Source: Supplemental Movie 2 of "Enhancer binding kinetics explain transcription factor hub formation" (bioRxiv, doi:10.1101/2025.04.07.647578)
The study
The authors use lattice light-sheet microscopy of living blastoderm-stage Drosophila embryos to study local high-concentration accumulations ("hubs") of Dorsal in nuclei. Dorsal is a transcription factor that patterns the dorsoventral axis: its nuclear level is high ventrally, lower laterally, and it is largely excluded from nuclei on the dorsal side.

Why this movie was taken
It is part of the basic description of Dorsal in nuclei at different positions along the axis. It shows the lateral transition point, the region between lateral and dorsal, during syncytial nuclear cycles 13 and 14. The only signal shown is endogenously tagged Dorsal-mNeonGreen (gray; brighter means more Dorsal). No perturbation is described. Single panel, 3D rendering of z-stacks with planes 0.3 µm apart. The printed clock runs from 0:00 to 55:07, apparently min:s; about 235 distinct frames, so roughly 14 s apart (estimated; the methods give about 9.6 s between stacks). Scale bar 2 µm. The embryo's axes are not labelled in the frames.

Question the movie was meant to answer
How is Dorsal distributed within and between nuclei in this region, and does this change over the two nuclear cycles?

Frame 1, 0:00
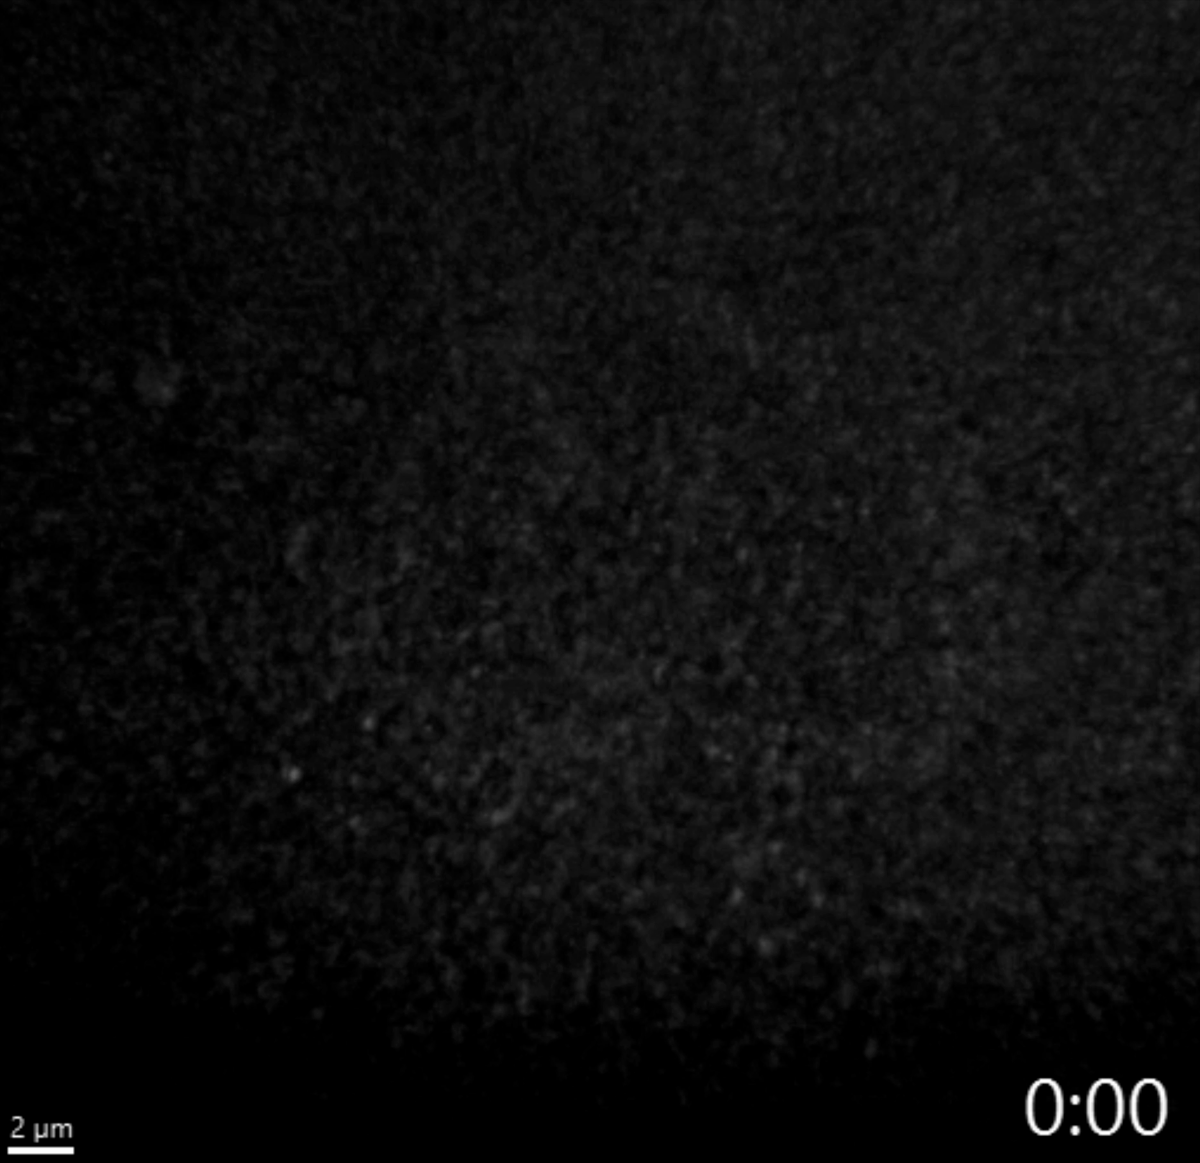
The fly embryo here is a syncytium: thousands of nuclei share one cytoplasm beneath the surface and divide almost in synchrony. Dorsal, an NF-κB-family factor, is held in the cytoplasm by the IκB-like protein Cactus. Ventral Toll signalling triggers Cactus degradation, freeing Dorsal to enter nuclei, bind its target enhancers, and activate or repress genes according to its concentration. Between lateral and dorsal, Toll activity is weak, so import and export should nearly balance and small differences between neighbouring nuclei could show. Each mitosis also breaks down the nuclear barrier to diffusion, so the gradient must be rebuilt every cycle. Dorsal-mNeonGreen lets us ask whether nuclei here fill or exclude Dorsal, and whether it gathers in hubs.

At this moment Dorsal is not sorted into compartments: the signal is a weak, grainy haze with no convincing nuclear outlines, either filled or dark. Probably the nuclei are in the mitosis before cycle 13 or have just left it, with Dorsal mixed through the cytoplasm. Equal nuclear and cytoplasmic levels in interphase would look similar, and one frame cannot separate these. The few brighter specks cannot be called hubs, since no nucleus can be placed around them and the signal is close to noise.

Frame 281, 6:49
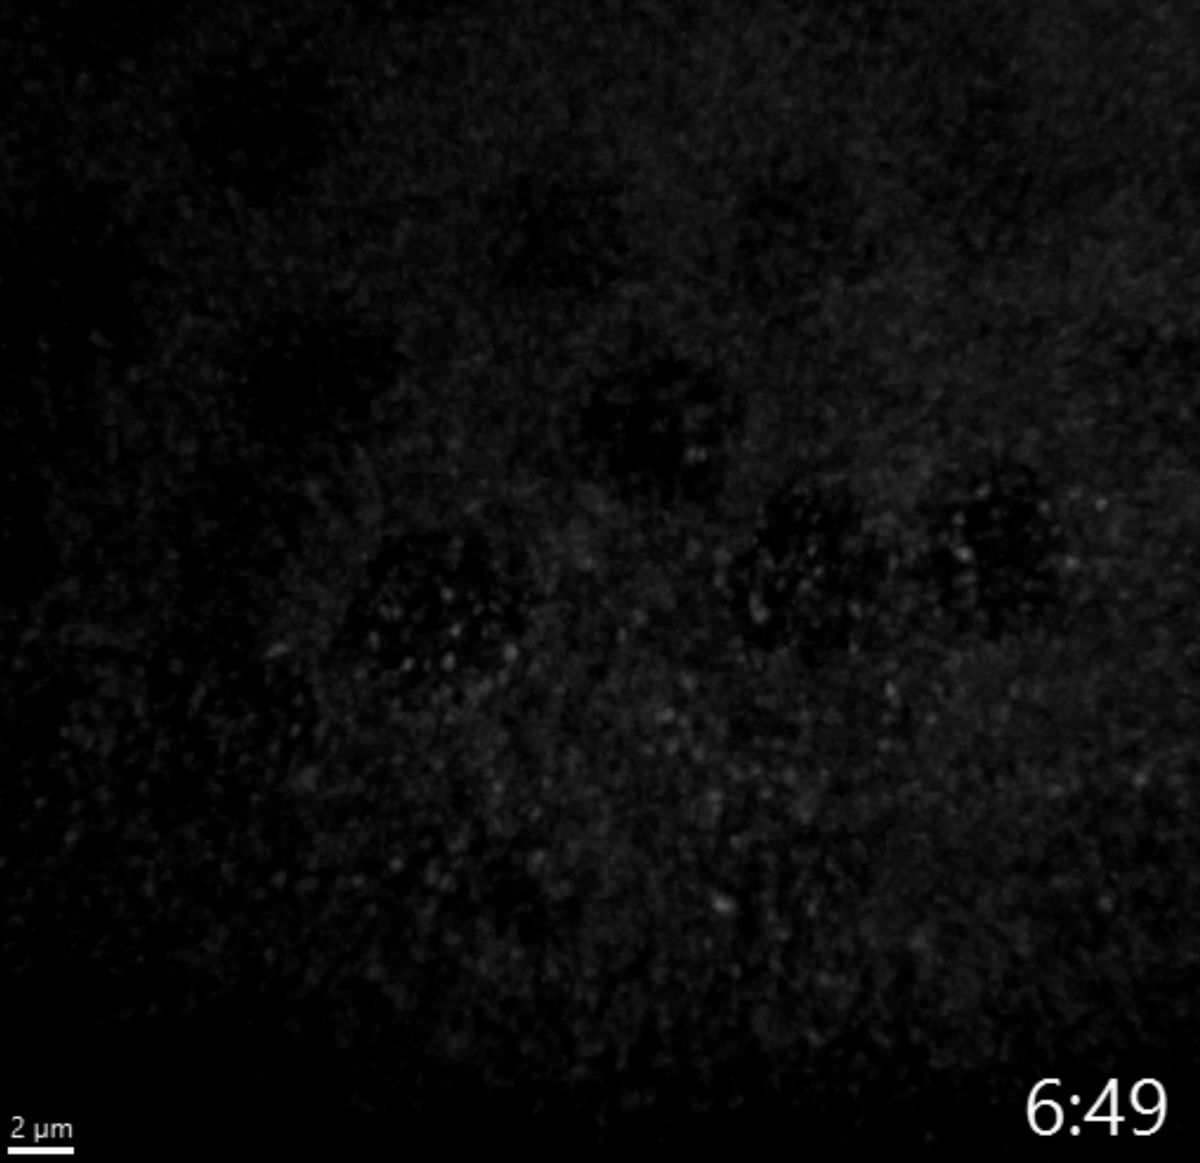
The nuclei are now sorting Dorsal out of their interior: round, Dorsal-poor nuclei about 5 µm wide emerge from the haze, faintly by about 1:30 and more sharply by 6:49. This favours the earlier reading that they had just left mitosis. The loss is gradual: mid-field nuclei fall from roughly three quarters of the surrounding cytoplasmic level at 1:30 to about half at 6:49. As the envelopes re-form and the nuclei grow, export and Cactus retention in the cytoplasm probably outpace import where Toll signalling is weak. In other work too, nuclei near the dorsal side begin interphase near the cytoplasmic level and then slowly lose Dorsal (PMC4400154).

Depletion is uneven. Nuclei farther up are already at a third of the cytoplasmic level or less and nearly speck-free, several in the middle of the field hold discrete bright specks against a dark interior, and those nearer the lower edge are still close to balance. This suggests that ventral lies that way, though signal also varies with depth. The specks are now candidate hubs: a small nuclear pool concentrated locally, perhaps on DNA. Similar specks in the cytoplasm and the 3D projection leave some placements uncertain.

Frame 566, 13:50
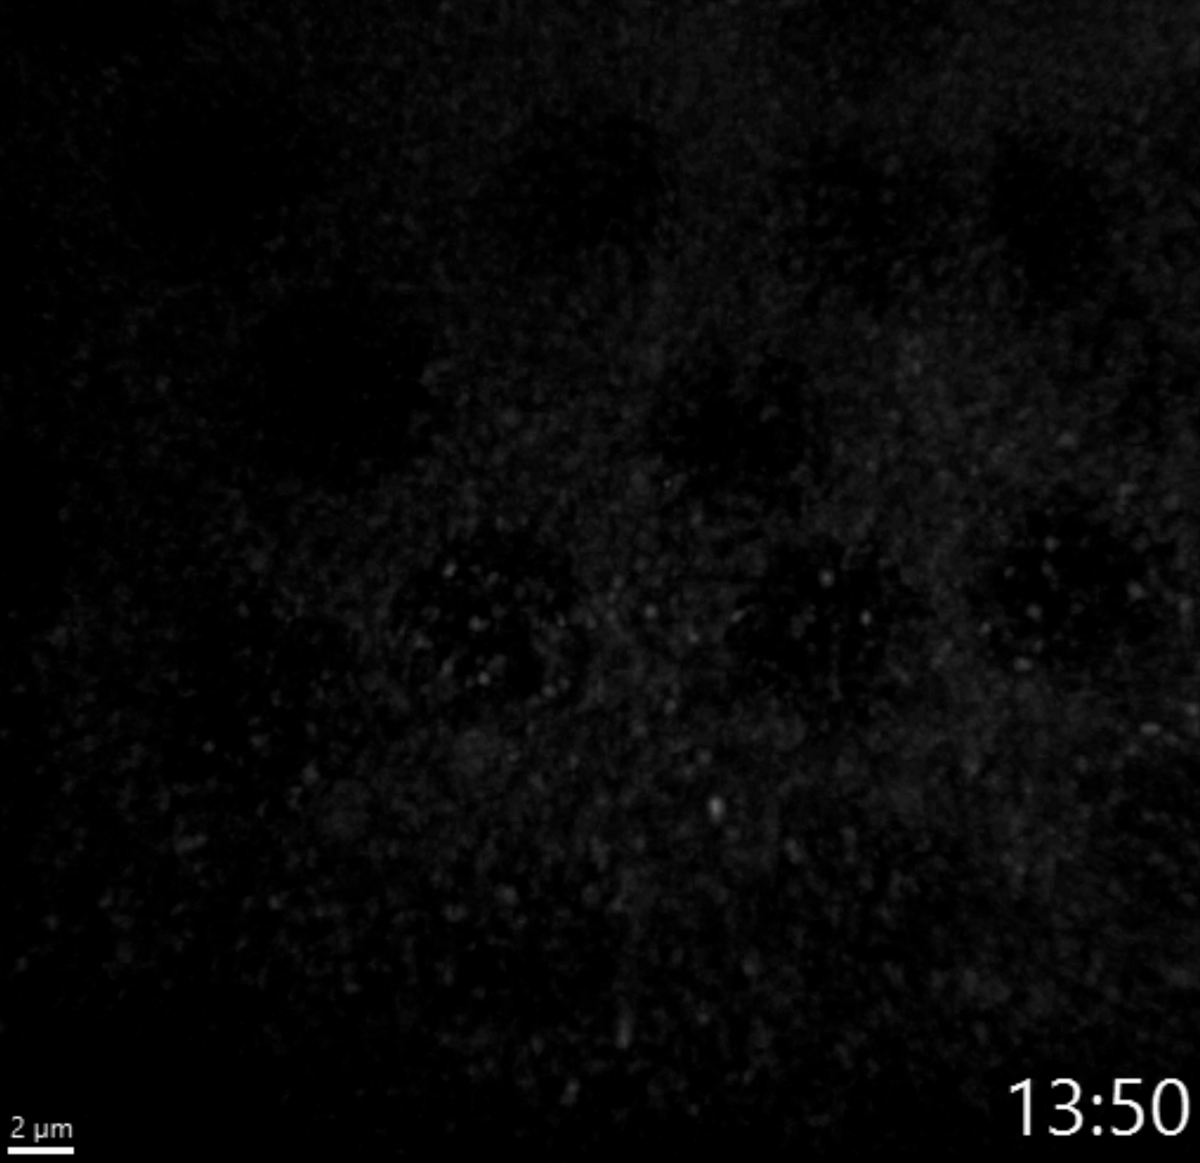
The nuclei keep losing Dorsal while they grow, and reach a floor. The best-outlined ones widen from about 5 to 6 µm by 12:43. Mid-field nuclei fall from about half of the surrounding cytoplasmic level at 6:49 to about a third by 11 min and then level off, while the cytoplasm around them hardly changes, so net export has probably run until weak import matched it. Nuclei near the lower edge also become depleted, but stop at about 0.7 of the cytoplasmic level, and those farther up fall to 0.1–0.3. Cycle 13 therefore already has a nuclear gradient, which strengthens the guess that ventral lies toward the lower edge. By 13:50 several edges are softer and the whole signal is dimmer, perhaps from drift in depth; Dorsal has not visibly flooded back, so I would not call this mitosis.

The specks of the middle row stand out more than the grain of the nearby cytoplasm; those farther up do not. Local accumulation therefore does not require a high overall nuclear level. Part of the middle-row pattern carries over from one stack to the next 11 s later, and weakly to 33 s, but it has changed after a minute, consistent with short-lived binding or clustering, or with hubs moving as chromatin moves.

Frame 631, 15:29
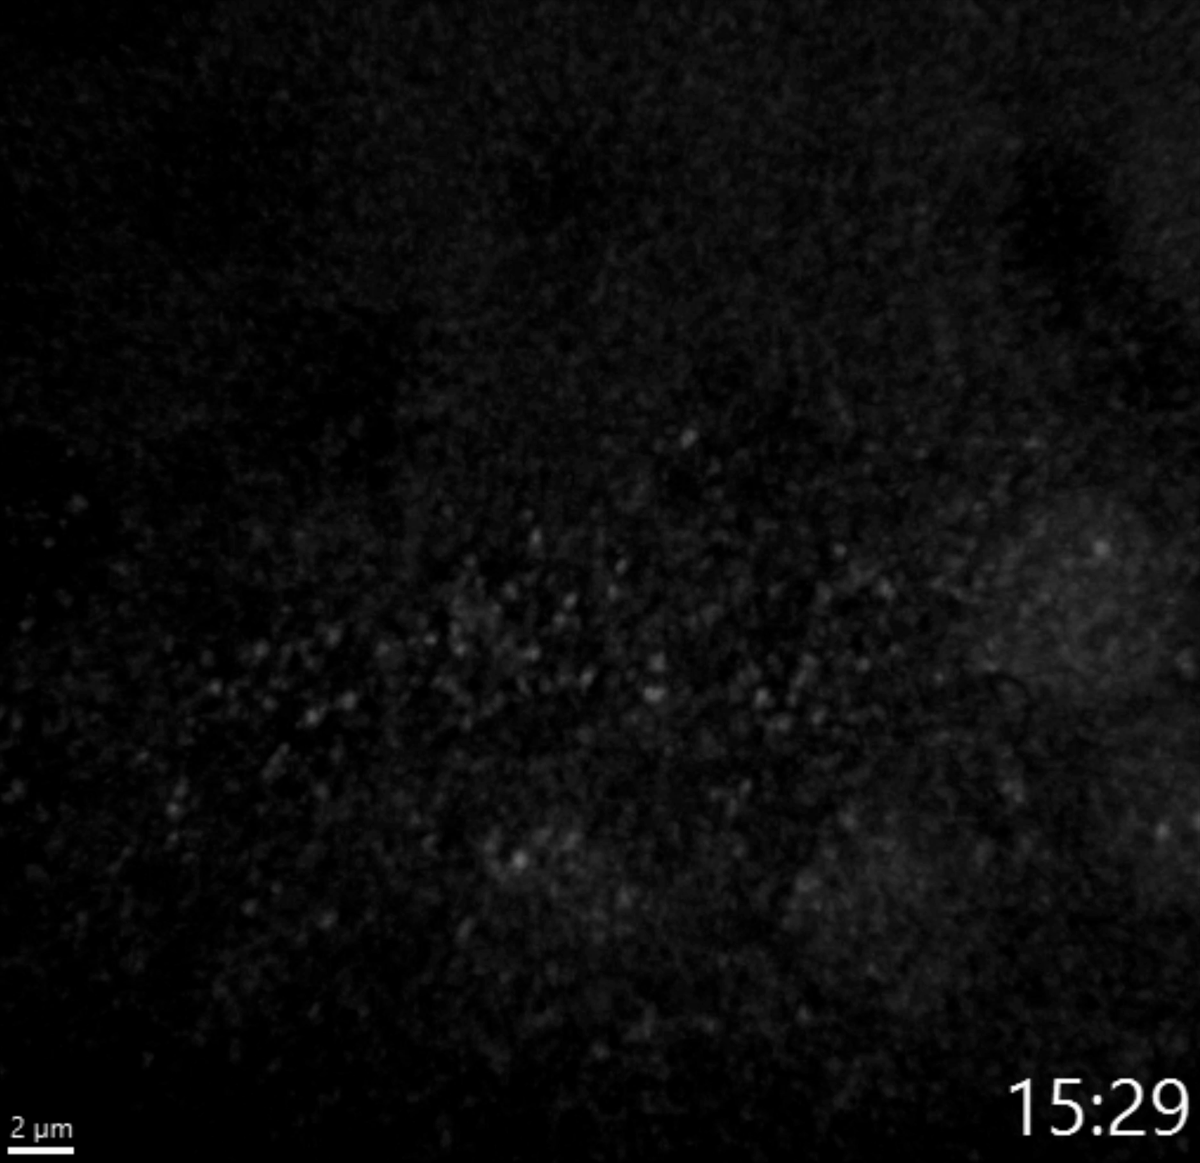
The nuclei are probably entering the mitosis that ends cycle 13, and the barrier that kept Dorsal out is breaking down. At 14:12 and 14:23 the middle-row nuclei are still crisp, dark and full of specks, so the softer edges at 13:50 were not mitosis. The rightmost then loses its contrast by 14:56 and is brighter than its surroundings by 15:07, as are hazy patches nearer the lower edge. By 15:29 the other middle nuclei have blurred, while several farther up are still darker than the cytoplasm. This staggered loss, from the lower and right side of the field upward, fits a mitotic wave.

Such filling within about a minute is too fast and widespread for stronger Toll signalling to be likely; leakage through an opening envelope explains it better, though depth drift may contribute. Equal mixing alone would only erase the contrast. The overshoot may arise because the spindle region, walled off by membrane sheets, excludes organelles and so holds more soluble protein: free tubulin reaches about 1.6 times the cytoplasmic level there in fly embryos, and inert dextran also concentrates (reviewed in PMC11222656). Some specks persist, but without nuclear outlines I would not call them hubs.

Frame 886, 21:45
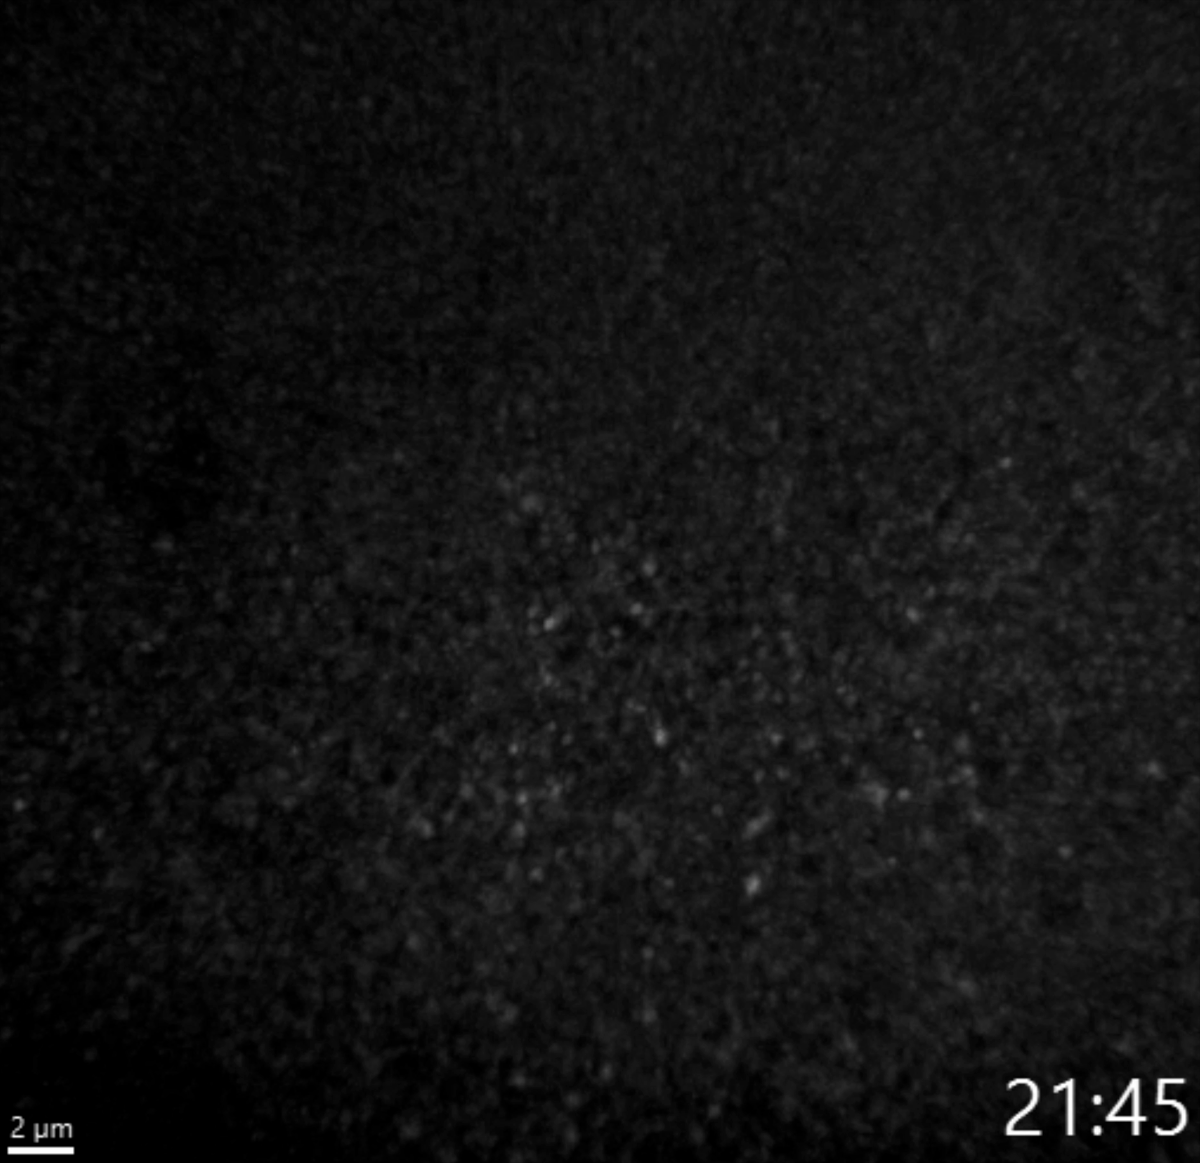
The nuclei go through the mitosis between cycles 13 and 14, and Dorsal enters every nuclear region visible before mixing back into the cytoplasm. By 16:24 rounded areas about 6 µm wide are nearly twice as bright as their surroundings across the field, including rows farther up that had been the emptiest. Filling in regions that had excluded Dorsal supports envelope leakage over stronger Toll signalling. The upper areas are fainter and fade first, by about 17:31–18:15, while those in the middle linger to about 19:32 and the lowest to about 20:30; depth may contribute. The areas shift by less than about 1 µm while they last, so the embryo is not sliding sideways.

The slow fade over 3 to 4 min, against filling in about a minute, probably reflects the spindle region dispersing as division proceeds. Chromosomes are unlabelled and no daughter nuclei are resolved. By 21:45 the haze resembles 0:00, so early cycle 14 nuclei may be re-forming but have not yet sorted Dorsal. One Dorsal-poor patch farther up is visible from about 20:10, before any nucleus is outlined, so it is more likely a yolk or lipid body than a nucleus.

During filling, the brightest specks lie mostly between the rounded areas, so specks alone do not identify nuclear hubs.

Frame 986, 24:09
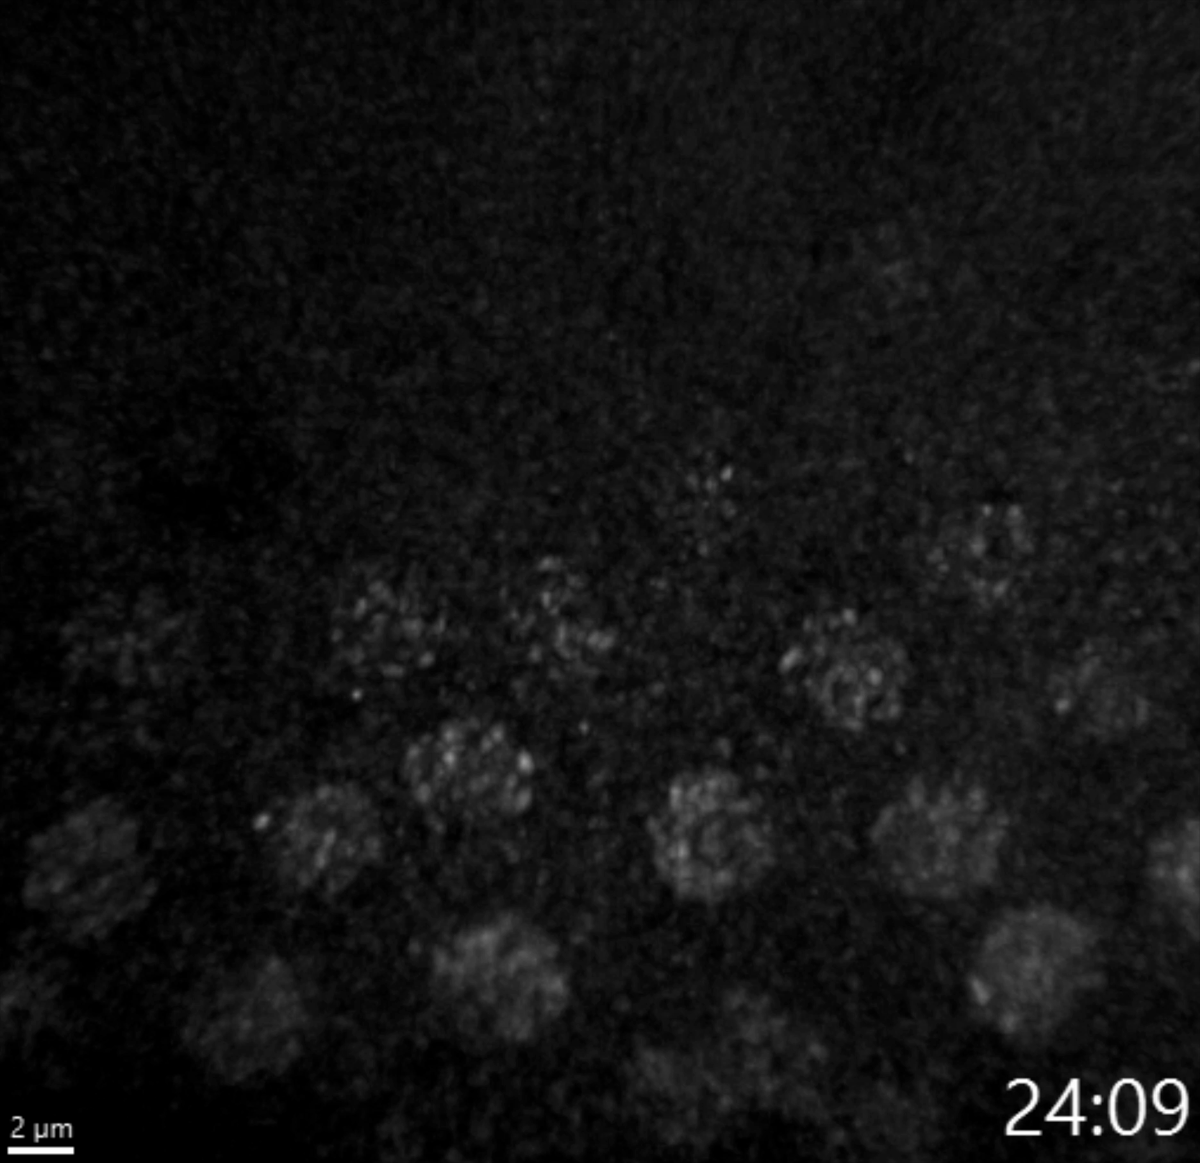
The daughter nuclei are entering cycle 14 and now import Dorsal, the reverse of cycle 13, when outlined nuclei became depleted. Faint nuclei appear by 22:07 near the lower edge, followed by the middle rows by 23:03. One middle nucleus grows from about 3 to 4 µm by 24:09 as it brightens and the nearby cytoplasm dims. Compact, sharpening, growing nuclei fit import through re-formed envelopes better than the earlier 6 µm spindle-like haze.

Filling is graded: lower nuclei are broadly filled, those higher are sparse and speckled, and the uppermost rows show none clearly. This strengthens the guess that ventral lies toward the lower edge. Staggered mitotic exit may contribute. A sideways shift of the embryo does not explain the switch: the mitotic areas stayed within about 1 µm of their places, and the new nuclei lie on either side of them, over the same ground where mid-field cycle 13 nuclei were dark. Dorsal's nuclear gradient is known to be rebuilt after each division, so it may simply be rebuilt at a higher level here; stronger import or weaker Cactus retention would do this.

Within the sparse nuclei, specks stand above a weak pool, better candidates for hubs; smoother filling lower down may partly reflect depth. Farther up, a Dorsal-poor ring about 5 µm wide around a brighter core persists, probably a yolk or lipid body.

